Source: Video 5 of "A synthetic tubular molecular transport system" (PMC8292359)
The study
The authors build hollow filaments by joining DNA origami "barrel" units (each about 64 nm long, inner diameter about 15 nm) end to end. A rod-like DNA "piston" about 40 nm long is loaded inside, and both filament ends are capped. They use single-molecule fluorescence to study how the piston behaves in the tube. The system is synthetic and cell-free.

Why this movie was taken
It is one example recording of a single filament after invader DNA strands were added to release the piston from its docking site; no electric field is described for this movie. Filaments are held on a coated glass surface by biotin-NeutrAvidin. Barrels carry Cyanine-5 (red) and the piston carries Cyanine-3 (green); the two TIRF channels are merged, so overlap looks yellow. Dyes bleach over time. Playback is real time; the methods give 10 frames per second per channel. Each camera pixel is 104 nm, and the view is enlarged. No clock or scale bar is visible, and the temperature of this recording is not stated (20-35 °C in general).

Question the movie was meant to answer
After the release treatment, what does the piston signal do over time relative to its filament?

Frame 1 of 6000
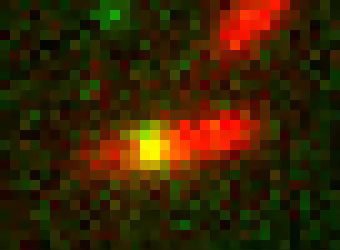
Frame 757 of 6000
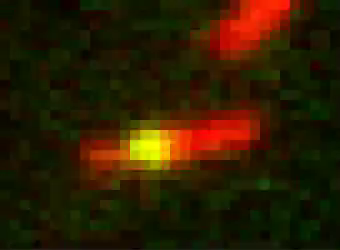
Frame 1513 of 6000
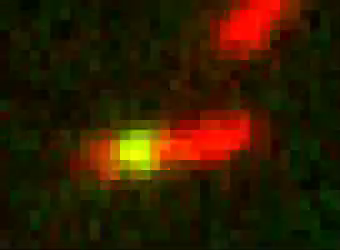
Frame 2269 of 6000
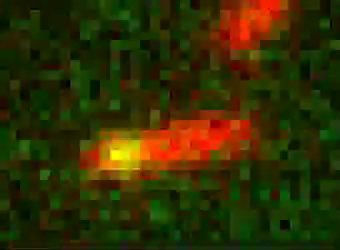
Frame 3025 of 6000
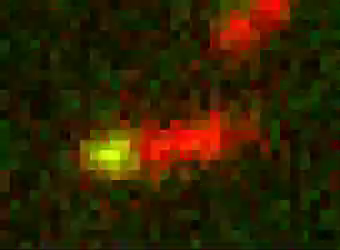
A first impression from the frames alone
The piston moves far between exposures, yet its image is almost never smeared. Seen: the piston's position changes by about 0.5 µm between exposures nominally 0.1 s apart, with near-zero memory (correlation about 0.05). Its Cy3 spot is nonetheless close to diffraction-limited in all but about 16 of 600 exposures. Established: for smooth diffusion at about 3 µm²/s, spread reaches about 0.25 µm in 10 ms and about 0.55 µm in 50 ms, so light collected for tens of milliseconds should usually give a streak. Inference: smooth free diffusion, long exposure and real-time playback cannot all hold. Light may be collected for only a few milliseconds, the real gap between shown exposures may be longer than 0.1 s, or the piston may dwell at sites and hop quickly between them. The last option would be new physics of the bore and would make a single diffusion constant misleading.

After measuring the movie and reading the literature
Sharp moving spot explained by one-second frame sampling
The DNA piston seems to leap along its tube without smearing mainly because the stills examined are one second apart, not a tenth of a second; at that spacing ordinary diffusion at the published speed gives similar jumps and a similarly faint blur.

Two tests could not be made. The 0.1 s steps of this piston were not decoded, and no exposure time was found, so its diffusivity and exposure cannot be separated. What follows concerns one piston in one filament.

The first reader saw the piston move half a micrometre between stills while staying a sharp spot, and argued that smooth diffusion, long exposure and real-time playback could not all hold. The measurements repeat: rms step 0.50 µm, lag-1 correlation 0.05 ± 0.05, and 6 of 300 early frames (20 of 600 overall) with a spot over 1.5 times longer than wide.

The stated interval is wrong. The stills are every tenth of 6000 frames recorded at 10 per second, hence one second apart. Movie 4, decoded the same way, follows Fig. 4a second by second, judged by eye, and the one-second MSD of Movie 5, 0.247 µm², is near the plateau of about 0.26 µm² in Fig. 5a.

At that interval no contradiction remains. Simulated diffusion at the paper's fastest 0.3 µm²/s, with 50 ms exposure, gives a mean extra variance of 4461 nm² along the tube; the data give 4383 (95% interval 3518-5349). The reader's 3 µm²/s at 50 ms would give about 36000. At 0.3-0.5 µm²/s, memory after one second is simulated at -0.04 to 0.19.

Several results soften this. The data have more very wide spots than the 0.3 µm²/s case (4.7% against 1.5%), and a D near 0.5 fits the lost memory better. Four slower pistons in Movie 1 gave width baselines from -1251 to 2331 nm², so the exposure cannot be fixed. They kept correlations of 0.21 to 0.78 at one second. Even so, memory fell with lag in 4 of 4, and reading their one-second steps as 0.1 s inflated D 3.2 to 4.4 times in 4 of 4.

Preferred positions are seen, with barriers of about 2.7 kT, against about 3 kT in Fig. 4c. Diffusion in that profile gives similar widths, so hopping inside an exposure is untested rather than excluded; so is 3 µm²/s with 5 ms. The paper already reports dwelling at sites (Fig. 4, Supplementary Figs 30 and 35), 64 nm periodic trapping and a Langevin model of it. Nothing new is left once the clock is corrected.

Conclusion: the jumps and sharp spots are real in the stills; the inference from them rests on an interval ten times too short.

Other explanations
(1) Exposure of a few ms: about 5%. At D=0.3-0.45 it predicts excess below about 1000 nm² against 4383, but the ± 2000 baseline makes this moderate evidence. D=3 with 5 ms fits the widths (4709 nm²) and 1 s samples cannot exclude it; it needs ten times the published D.
(2) Sub-exposure dwell and hop as the cause of the sharp spots: about 5%, untested. Preferred sites are seen (histogram bin variance 120 against 37 at the 99.9% point of a uniform null; internal barrier about 2.7 kT), although pixel locking may add to the histogram structure. Langevin runs in that profile give similar widths (D=0.5, 50 ms: mean 5861, 23% above 1e4), so widths do not separate smooth from weakly trapped motion.
(3) Playback not real time: about 1%; Movie 4 matches the Fig. 4a axis by eye.
(4) Fit, autoscaling or compression hides streaks: minor; the fit recovers widening in simulation at D=3, but compression was not simulated.
Rivals overlap with the main explanation, so the figures need not sum to one.

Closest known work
PMC8292359 (source, opened): nearest; same piston, same movie, its mobility, preferred sites, 64 nm trapping and non-Gaussian velocities. It does not analyse spot width; after the time base is corrected nothing is left as new. PMC8429550 (opened, passages): highlight of the source, nothing on blur. PMC7326962 (opened, passages): viral nucleocapsids hop trap to trap at 100 frames/s, which resembles diffusion at slower frame rates; different system, same caution. PMC12632838 and PMC4980458: abstracts only, general background on motion blur and on sliding DNA rotaxanes.

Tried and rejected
64 nm periodicity in this movie: vector length 0.072 against about 0.044 by chance, weaker than 0.103 at the projected pixel period of 106 nm, so no claim. Width against step size: rho -0.02 (step in) and -0.10 (step out), neither significant. Calibrating exposure from Movie 1: most tracks hold several pistons, and in the four usable ones the width excess did not rank with mobility. Movie 6 field-driven transit as an exposure ruler: kept every fourth frame, viewed only, one smeared transit at frame 41, not quantified. Movie 3 shows streaked or two-lobed signals in single frames, but several pistons are present.

